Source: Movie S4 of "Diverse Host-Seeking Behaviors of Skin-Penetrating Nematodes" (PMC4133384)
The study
The authors compare movement, nictation and responses to heat and odorants in infective juveniles (IJs, the developmentally arrested third-stage larvae that infect hosts) of several parasitic nematodes, including human, rat, ruminant and insect parasites.

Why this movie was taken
It goes with the nictation assays. It shows an IJ of the rat parasite Strongyloides ratti (the paper uses strain ED321) on a "micro-dirt" chip: 5% agar covered in pillars 25 µm high, 25 µm in radius and 25 µm apart, seen as the regular grid of circles. IJs cannot stand on standard agar plates because of surface tension. In the assay, IJs acclimated for 10 min and were watched for 2 min; nictation means raising the head off the surface, standing or waving, for at least 5 s. Single greyscale view through a microscope, with no fluorescent marker, no stated stimulus, and no printed clock or scale bar; the frame interval is not stated. The paper does not say which end of the worm is which in these frames.

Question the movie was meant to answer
How does this IJ move and hold its body on the pillared surface, and does it at any time meet the definition of nictation?

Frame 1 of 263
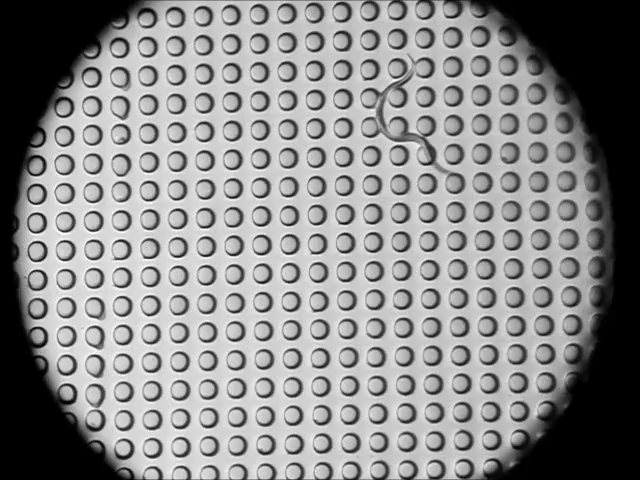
The subject is a Strongyloides ratti infective juvenile, an arrested, non-feeding larva that must find a rat on stored reserves. Nematodes generally crawl by contracting dorsal and ventral body-wall muscle alternately against a pressurised body and elastic cuticle, so that bends travel along the body and push on whatever it touches. On flat agar the water film pins a larva down. The pillars offer raised footholds from which it could lift its head and nictate, a posture thought to aid attachment to a passing host. In C. elegans dauers, nictation depends on the IL2 head neurons; whether that holds here is not tested. The assay asks whether this larva crawls or raises its head for at least 5 s.

At the moment the larva holds an S-shaped posture with opposite bends along its length, consistent with a crawling wave, although a still frame cannot show whether it is moving. Its midbody curves around and between pillars and, nearer one end, crosses a pillar top, so it is not confined to the channels. Most of the body is sharp and seems to rest on the array. The two ends differ: one is finely tapered, sharp and curled between pillars, as a tail would be, while the end beyond the crossed pillar is faint and soft, through motion or a slight lift out of focus. With head and tail unidentified, nothing yet qualifies as nictation.

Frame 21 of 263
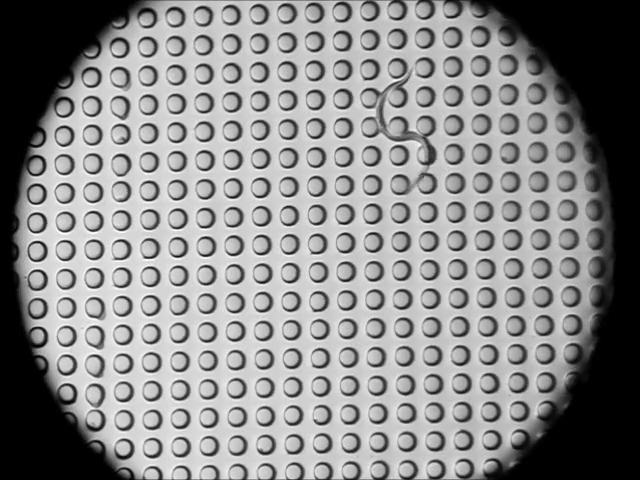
The larva now bends one end actively while most of its body stays braced among the pillars. The soft end first reaches slightly outward, then swings back across the array and curls the opposite way, deepening the bend behind it. Body-wall muscle is probably shortening on the side toward which this end swings while the opposite side relaxes. The midbody curve holds its place, but the tapered opposite tip draws in by a little under half a pillar spacing and the free part lengthens by about as much. The body has therefore probably slid a short way along its own track with the sweeping end leading, although unbending of the tapered tip could add to this.

The sweeping end is therefore probably the head, searching the surface or starting a crawling bend, though C. elegans dauers on a similar pillared surface occasionally raise and wave the tail instead (PMC10393159). It stays soft even as the midbody remains sharp, so it may be lifted, though motion blur could look similar. Without a frame interval or a clear view of height, this is possible head waving, not established nictation.

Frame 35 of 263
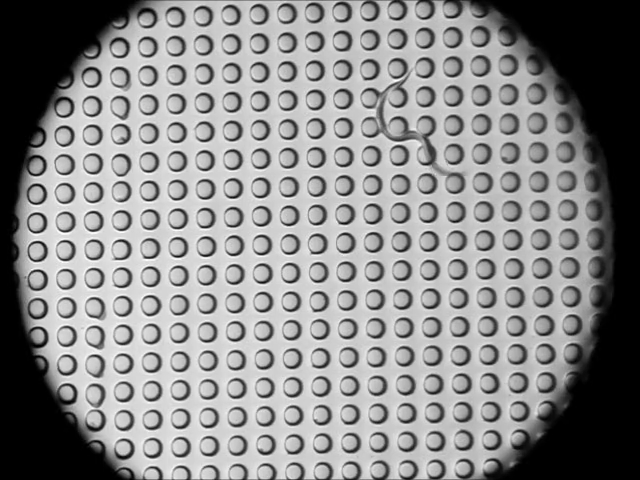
The larva now swings its free front part through a wide arc while the rest of its body serves as an anchor. From its curl on one side, the mobile end uncurls slowly, straightens, then sweeps faster to the opposite side and bends that way. Contraction has therefore probably switched from one side's body-wall muscle to the other's. The midbody and far tip barely move, so the larva is not crawling here, and the small slide suggested earlier has nearly stopped. This one-ended movement strengthens the case that the mobile end is the head.

The swinging part crosses the line of a pillar without visibly catching on it, and stays soft even while moving slowly, with edges only about half as crisp as the braced midbody, which favours a lift out of focus over motion blur. The darker stretch at its base lies over a pillar's shadowed rim, so it says little about height. This looks like the waving form of nictation, but height is inferred and the 5 s criterion cannot be checked without a frame interval.

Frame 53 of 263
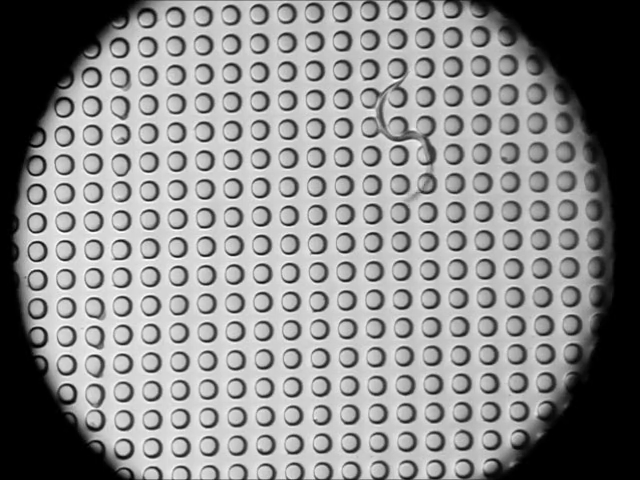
The larva makes a return stroke with its free end, so the waving is now a repeated, side-to-side movement rather than a single turn. The end first extends fully outward, then swings back and finishes curled to the opposite side. The new bend shows near the tip first and then involves the base of the mobile part, as if body-wall contraction switched sides from the tip backward. This again suggests the mobile end is the head.

The midbody remains braced around the same pillars. The opposite tip draws in by only a fraction of a pillar spacing while the free part grows by a similar fraction, so the body is sliding forward, but slowly.

At full outward reach the end pauses and sharpens, then fades as it swings, so motion blur accounts for part of its softness. Even at the pause its outline is only a little over half as crisp as the braced midbody, which still favours a lift out of the focal plane. The end again passes across a pillar, whose outline shows through it, without visibly catching. Waving nictation remains likely, but lift and the 5 s duration are unproven.

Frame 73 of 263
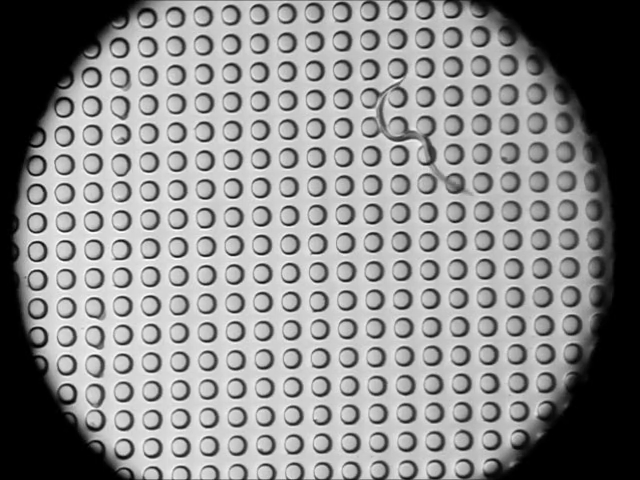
The larva reverses its free end again, completing another swing around the same braced body. The end first curls a little further inward, uncurls slowly, then sweeps quickly through straight to the outward side, where it bends outward before partly straightening. Body-wall muscle activity has probably switched sides again. The bend at the base opens as well, so the whole free portion turns, not just the tip. Successive inward and outward turning points have each come about 35 frames apart, so the waving is roughly rhythmic. The midbody keeps its place among the pillars, and the opposite tip draws in only about a fifth of a spacing, far too slowly for ordinary crawling, though the free part goes on lengthening slightly.

The end is darkest near both turning points and faintest mid-sweep, as motion blur would produce, though rising and falling through the focal plane would do the same. Blur cannot be the whole explanation, because the end is still soft when it slows at the outward side, with edges less than half as crisp as the midbody's. It also crosses a pillar without visibly catching. The repeated sweeps, probably of the head, strengthen the case for waving nictation, but height and the 5 s duration remain unproven.

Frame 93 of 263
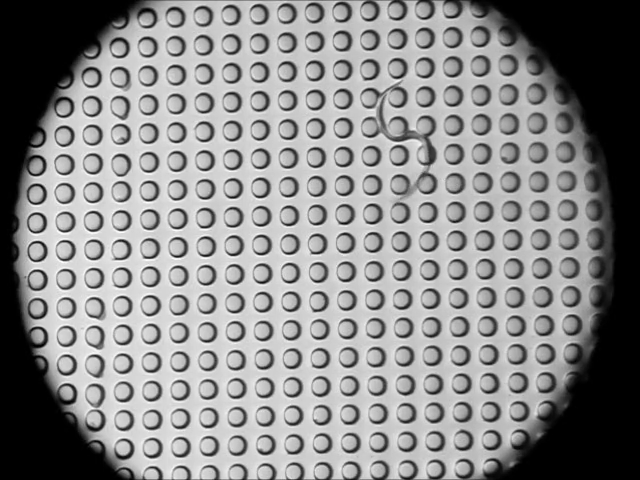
The larva makes another inward stroke with its free end, and the bend appears to start near the tip and move back toward the braced body. The end holds its outward reach, sweeps quickly through straight, and hooks inward near the tip while its base is still fairly straight. The bend at the base then deepens as the tip begins to straighten. Body-wall contraction has probably switched sides and passed backward, as in a head-to-tail crawling wave. The bend stops short of the midbody, though, whose curves keep their place among the pillars. The opposite tip slips in by only about a quarter of a spacing, so the stroke moves the probable head much more than it moves the larva. These small slips add up: since the first frame the tail has drawn in by about one spacing and the free part has lengthened by about as much, so the larva reaches further out each time it waves.

The end again passes over pillars without catching and stays soft even while it is held almost still at full outward reach, as expected of a raised, waving head. Nictation remains likely, but neither lift nor 5 s duration is confirmed.

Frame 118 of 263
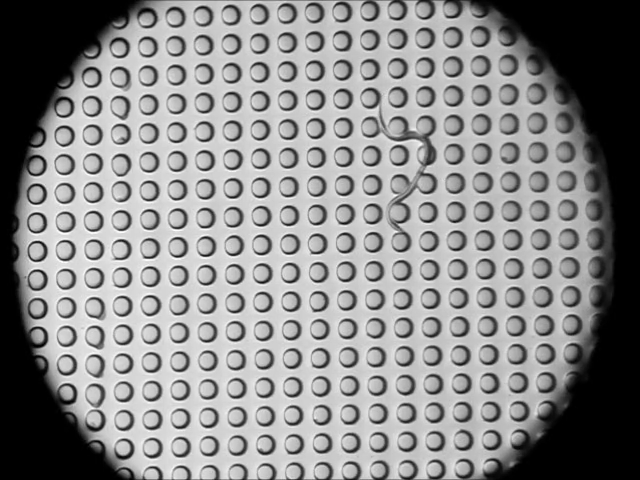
The larva stops waving and starts crawling, with its formerly free end leading. From its last inward stroke, that end settles across the next row of pillars within about four frames, and its outline becomes as crisp as the midbody's. The opposite tip then slides steadily along the body's curve, withdrawing by a little over one pillar spacing as the leading end gains a similar distance, several times faster than the slow slip during waving. The middle bends stay in place while the body slides through them, as expected when alternating muscle contraction passes along the body and pushes against pillars or the water film. The leading tip curls around one pillar, making a new bend of the opposite sense for the body to follow.

An end that both searched and now leads is very probably the head, though reverse crawling is not formally excluded. Its sudden sharpening here, compared with its softness even when slow earlier, strengthens the case that it had been raised and has now come down onto the array. Any nictation bout has therefore probably ended, but whether it lasted 5 s remains unknown.

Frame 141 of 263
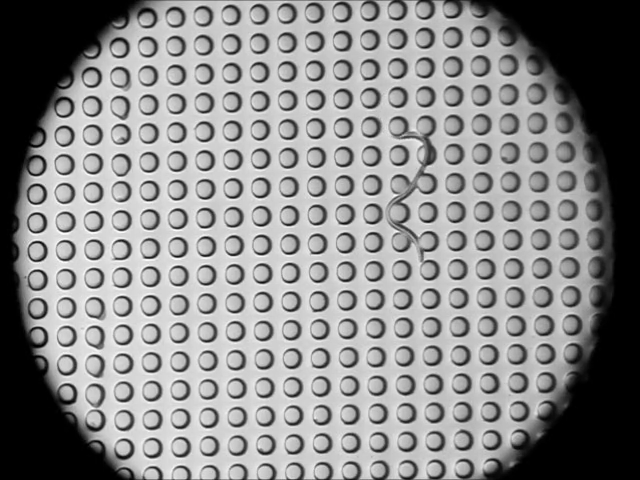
The larva keeps crawling forward, and its body threads along the track its leading end lays down. That end finishes rounding its pillar, crosses the edge of the next, then turns between two neighbours, starting a bend opposite to the last. Body-wall contraction has therefore probably switched sides again near the front, as in the waving strokes, but now each bend becomes a path that the body follows. The trailing tip withdraws steadily by a little over one pillar spacing, roughly matching the gain in front, and the rear bend disappears as the tail slips out of it.

The middle bends stay fixed against the array while the body slides through them, so the wave is turned into travel with little slip. The trailing tip is finely drawn out and the leading end looks blunter, which fits tail and head and makes reverse crawling less likely. The leading end stays fairly sharp and advances with the body, so nothing here suggests nictation.

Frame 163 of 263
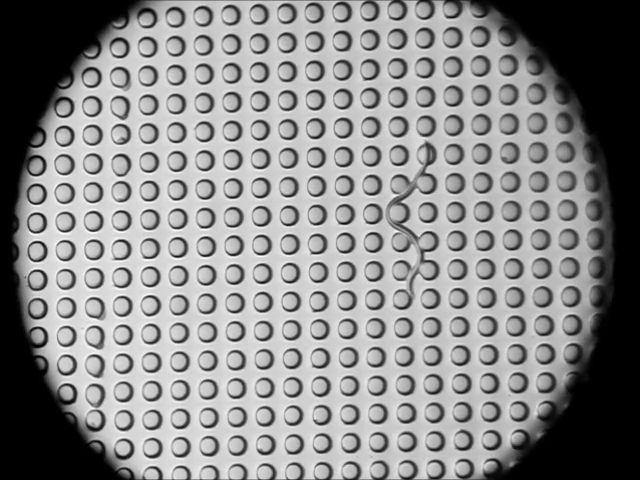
The larva continues to crawl head first (if the leading end is the head), with each bend passing down the body as the animal slides through it. The leading end rounds the flank of a pillar and turns back toward the neighbouring column. Its tip then begins curling the opposite way, so contraction near the front has probably switched sides twice. The first of these bends is already being filled by the body behind it. The tip advances more slowly midway through the turn, then speeds up, while the tail slips out of its rear hook and loses that bend. Front and rear each move a little over one pillar spacing.

The bend against the midbody pillar stays put, supporting push-off with little slip. The new front bends are shallower than that one, perhaps because the head now runs in the channel between two columns. The leading end softens at times but keeps advancing with the body, so brief lifting is possible, and nothing here suggests nictation.

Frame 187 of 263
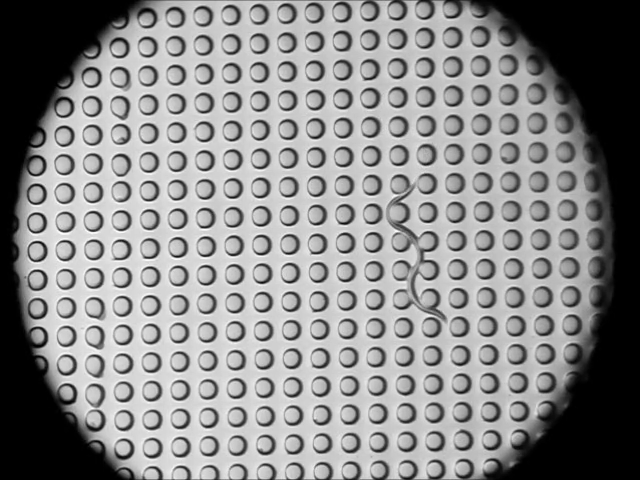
The larva keeps crawling with its presumed head in front, and the curl just beginning at its tip last time becomes a full bend around the next pillar. Body-wall muscle on the inside of that turn has probably stayed contracted while the head advances, turning it out of the channel between columns and into the gap between two rows. By the end the tip dips slightly the other way, which may be the next switch of sides.

The head gains about one and a half pillar spacings, and the trailing tip withdraws by a similar amount, leaving the pillar it had overlain. The bends between stay against the same pillars while the body slides through them, so little effort is lost to slip. The new bend is deeper than the previous front bends, so my suggestion that the channel was keeping them shallow is weakened; bend depth may simply develop as the head turns. The head travels continuously with the body and shows no anchored waving, so nothing here suggests nictation.

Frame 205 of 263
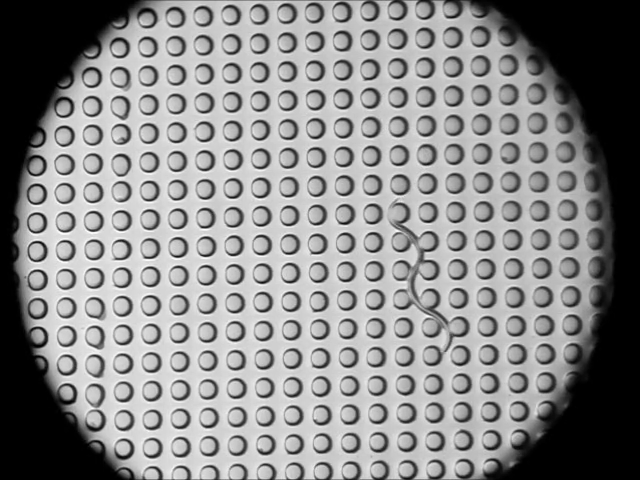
The larva keeps crawling head first, and the slight dip at its tip last time has grown into a full bend opposite to the one before. Contraction near the front has therefore probably switched sides, as suggested. The head leaves the gap between two rows, turns along the flank of the next pillar, then curls back toward the adjacent column.

The head and the tapered tail each travel about one pillar spacing along the body's track, the tail drawing in to the pillar that still holds the rearmost bend. The middle bends stay against the same pillars, so the body still slides through them with little slip. With sides switching at the front about once every pillar or two, the array may help to time or place the bends, although an internal rhythm would do the same. In C. elegans, a post array spaced to match the worm's bends speeds travel, and mutants lacking touch-receptor channels lose much of that gain (PMC2430527), so touch is a reasonable guess here.

The tip softens a little as it curls, so a brief lift is possible, but it advances with the body and shows no anchored waving, so this is not evidence of nictation.

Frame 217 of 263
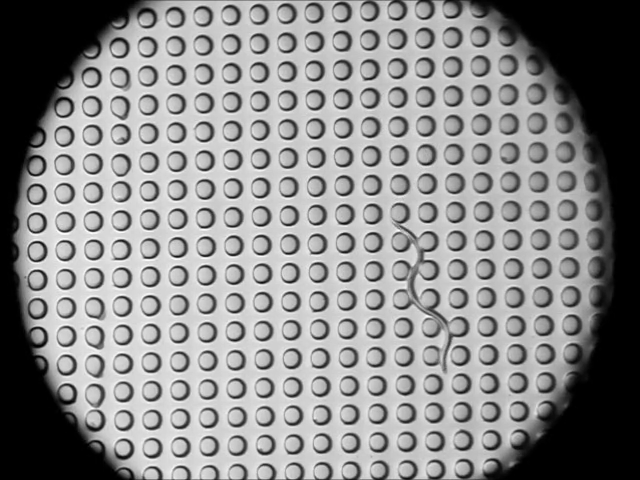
The larva keeps crawling head first at about its earlier pace, advancing a little under one pillar spacing in these few frames while the front reduces its last curl. Its head finishes turning toward the adjacent column, reaches the rim of a pillar there, then partly straightens and follows that pillar's flank into the space before the next row. By the end the tip deviates slightly the other way, so the body-wall muscle that made the curl is probably relaxing as the opposite side begins to contract. This change is too small to call a new bend, and the pillar's rim could also have deflected the tip.

The tail withdraws a similar distance and loses its rear hook around the last pillar, while the middle bends hold their places, so push-off still involves little slip. The touch on the pillar's rim does not obviously hold the larva back.

The head's sharpness changes little through the turn, and no anchored waving or raised posture is evident.

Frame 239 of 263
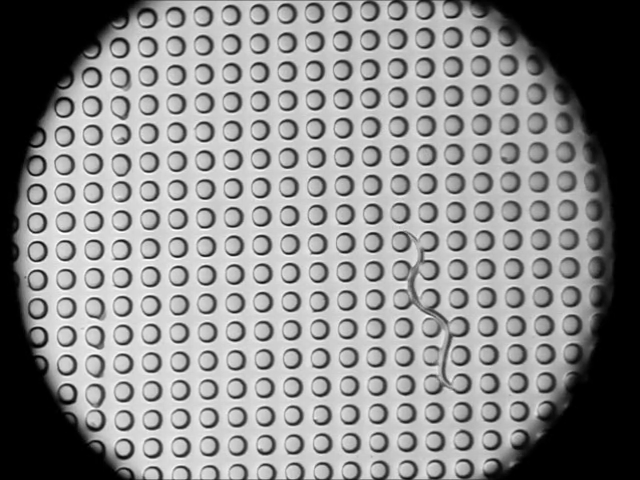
The larva stalls for a while with its presumed head against a pillar, then crawls on around it. The slight deviation at its tip becomes a true bend, so the body-wall muscle on the new side has probably taken over as the last curl relaxes. The head moves promptly to the pillar's flank, almost stops there for about ten frames, then slides along the lower flank as the bend deepens into a hook.

The tail slows along with the head and picks up again toward the end, so the whole body pauses rather than just the tip. Each end gains only a little over half a pillar spacing, about a third of the earlier pace, while the middle bends keep their places. Because the pause begins as the tip meets the pillar, contact is a likely cause: the larva may be feeling the obstacle or being held by it, though a spontaneous pause remains possible. The head stays fairly sharp and makes no side-to-side sweeps, so this is not evidence of nictation.

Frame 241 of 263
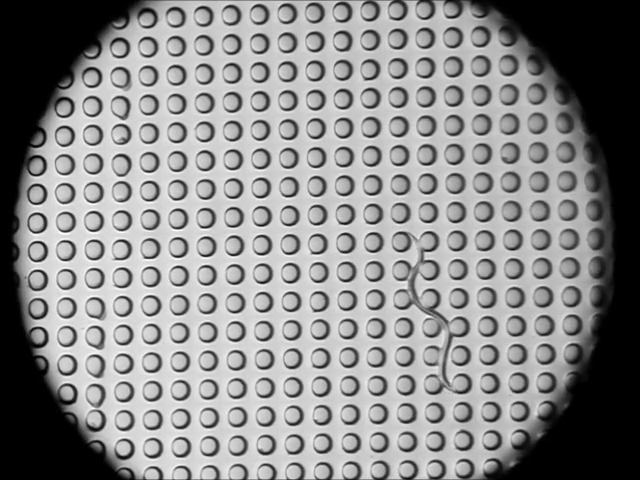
The larva barely changes over these two frames: its presumed head stays hooked around the lower flank of the same pillar, and every bend keeps its shape and place. The head and the tapered tail may each creep forward by a small fraction of a pillar spacing, in the direction of the crawl already under way, but this is close to the limit of what can be read.

The larva has therefore not reversed or switched bending sides at the front, and the muscle on the inside of the hook is probably still contracted. The interval is too short to tell slow crawling from another stall, so it does not help decide whether pillar contact caused the earlier pause. The head makes no sweep and shows no new loss of sharpness, so there is no sign of renewed nictation.

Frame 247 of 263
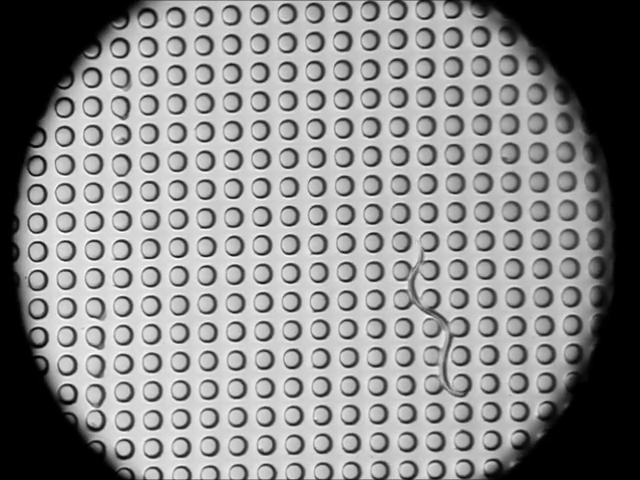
The larva is crawling steadily again, its presumed head sliding along the lower flank of the pillar where it had stalled. The head and the tapered tail each travel a little under half a pillar spacing, with no obvious pause. Per frame, that is at least as fast as the crawl before the slowdown, so any hold at the pillar was brief. The previous interval was therefore more likely part of a restart than a second lasting stall.

Muscle on the inside of the front bend probably stays contracted, because the head wraps further under the pillar without switching sides, and the body behind it fills the hook. The tail slips out of its own small rear hook while the middle bends stay against the same pillars, so thrust still becomes travel with little slip. Pillar contact now appears to guide the head or give it purchase as much as hinder it. The head advances with the body and makes no anchored sweep, so nictation has not resumed.

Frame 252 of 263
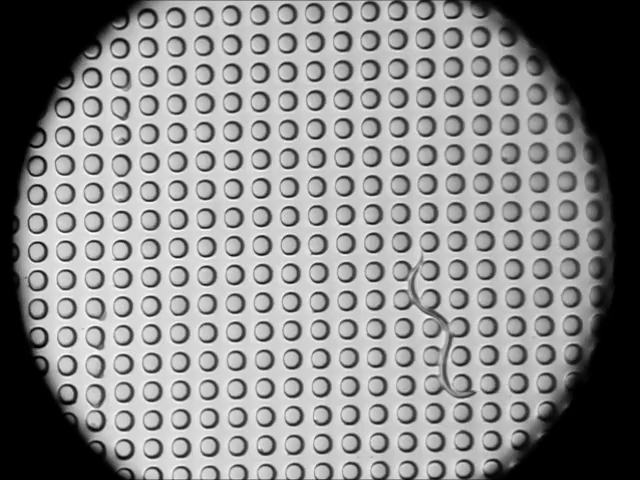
The larva keeps crawling with its presumed head in front, following the turn it began around the pillar where it had stalled. The head slides past the underside of that pillar into the gap beside it, gaining about a third of a pillar spacing without an obvious pause. The tip still curves in the same sense, slightly back toward the pillar's row, so body-wall muscle on the inside of the turn is probably still contracted and the front has not yet switched sides.

The tail withdraws by a similar or slightly larger distance and loses what remained of its rear bend, while the middle bends stay against the same pillars. The larva is therefore still sliding along its own track with little slip. The leading tip now looks more pointed, so my earlier use of its blunt shape to identify the head was weak; the searching and leading behaviour is better evidence. The tip stays fairly sharp and makes no anchored sweep, so there is no sign of renewed nictation.

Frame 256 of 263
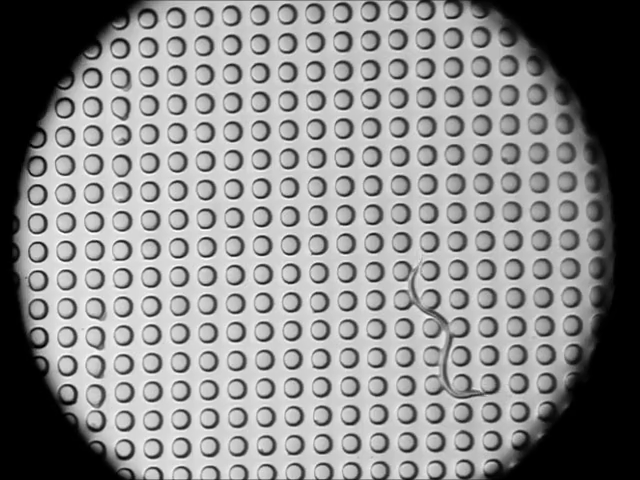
The larva keeps crawling with its presumed head in front, and its front now straightens as it leaves the pillar it has been rounding. The head crosses the gap and reaches the lower rim of the next pillar in the same row, gaining a little under half a pillar spacing in small, fairly steady steps. The slight curve of the tip back toward the row opens out, so the body-wall muscle on the inside of the turn is probably relaxing near the front. This may precede a switch of sides, but no opposite bend has formed; contact with the next pillar could also be deflecting the tip.

Behind it, the hook remains around the first pillar as body slides into it, and the middle bends hold their places. The tapered tail draws in by a smaller distance, although its faint tip is hard to place. The head softens where it meets the pillar rim, which could be a slight lift or just overlap with the edge, and without anchored sweeping there is no sign of renewed nictation.

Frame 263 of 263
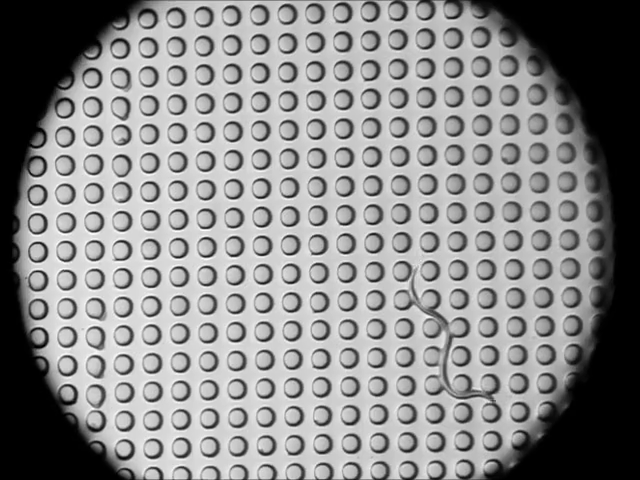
The larva ends the recording still crawling with its presumed head in front, and the straightening seen last time now becomes a bend to the opposite side. The head first slides along the lower rim of the next pillar, then its tip turns away from that row toward the row beyond. Body-wall contraction has therefore probably switched sides at the front, although the pillar's rim could also be deflecting the tip.

The head and tapered tail each travel a little under half a pillar spacing, and the tail's last curve flattens as it withdraws. The hook and middle bends stay against the same pillars, so thrust still becomes travel with little slip.

Overall, the larva first swept its presumed head repeatedly from side to side over a braced body that crept forward by only about one pillar spacing, then put the head down and changed to sustained crawling, interrupted by one near-stall at a pillar. The early sweeps probably were waving nictation, but without direct height or a frame interval, neither lift nor the 5 s criterion can be confirmed.

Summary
A *Strongyloides ratti* infective juvenile moves by contracting body-wall muscle alternately on opposite sides, which bends it against the pillars or water film. Here the same bending served two behaviours. From about frame 1 to 93, most of the body stayed braced among the same pillars while one end, probably the head, swept repeatedly from side to side, about one full cycle every 34 frames. Bends appeared to start near the tip and stop short of the midbody. The bracing was not perfect: the tail drew in by about one pillar spacing and the free end lengthened by about as much.

Between about frames 94 and 97 the sweeping end settled and sharpened, then led sustained crawling. New bends formed in front, stayed against the array, and the body slid through them with little slip. The larva nearly stalled at a pillar between about frames 223 and 235, then crawled to the end (263). From frame 73 the tail moved nearly seven spacings in a straight line, about one body length, and a little over nine along its curved path. The frame interval is unstated, so times are frame numbers only.

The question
The movie answers this partly. How the larva moves is clear: it waves around a braced body until about frame 93, then crawls along its own track, with bends passing from the leading end to the tail. Frames 187, 241 and 263 show the crawl.

Nictation is probable, not proven. In frames 1 to 93 the free end crosses pillars without visibly catching. Even when nearly still it is only about half as crisp as the braced midbody, which blur alone would not explain, and it becomes as crisp as the midbody within about four frames when it settles. The nictating *N. brasiliensis* larva in the paper's Movie S3 likewise shows a soft end passing over pillars. Height and duration are still not shown directly. The sweeps fill about 93 frames, so they would last 5 s only if the movie runs at about 18 frames per second or slower. Head identity is inferred from this end leading the crawl; *C. elegans* dauers can also wave the tail (PMC10393159). Nothing after frame 118 suggests nictation.

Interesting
First, front bends seem to stop before the midbody during waving but pass along the body during crawling. The front also switches sides about every 17 frames when waving but about every 25 to 30 when crawling. One head-bending circuit may run faster when the head is free of load, with its coupling to the rear gated; in *C. elegans*, head and body circuits can generate separate rhythms (PMC5780042). I am moderately sure of the pattern but unsure of the mechanism. Curvature maps of many larvae, with muscle calcium imaging if feasible, would test it.

Second, waving gave way to crawling within a few frames, without a stated stimulus. This could be an internal search-to-travel switch, or the head simply regaining contact with the surface after the slow forward slip carried it over the next row. I am fairly sure of the change but not of its cause. Side-view, time-stamped recordings, with and without host odour or warmth, would separate these.

Third, the crawling larva formed bends about every one to two pillars and nearly stalled when its tip met one pillar, then curled around it. The array may guide bend placement through touch or simple mechanics; in *C. elegans*, travel through a post array depends on post spacing and on touch-receptor channels (PMC2430527). Confidence is low, from one animal. Varying pillar spacing, and ablating candidate touch neurons, would show whether bend length follows the array.

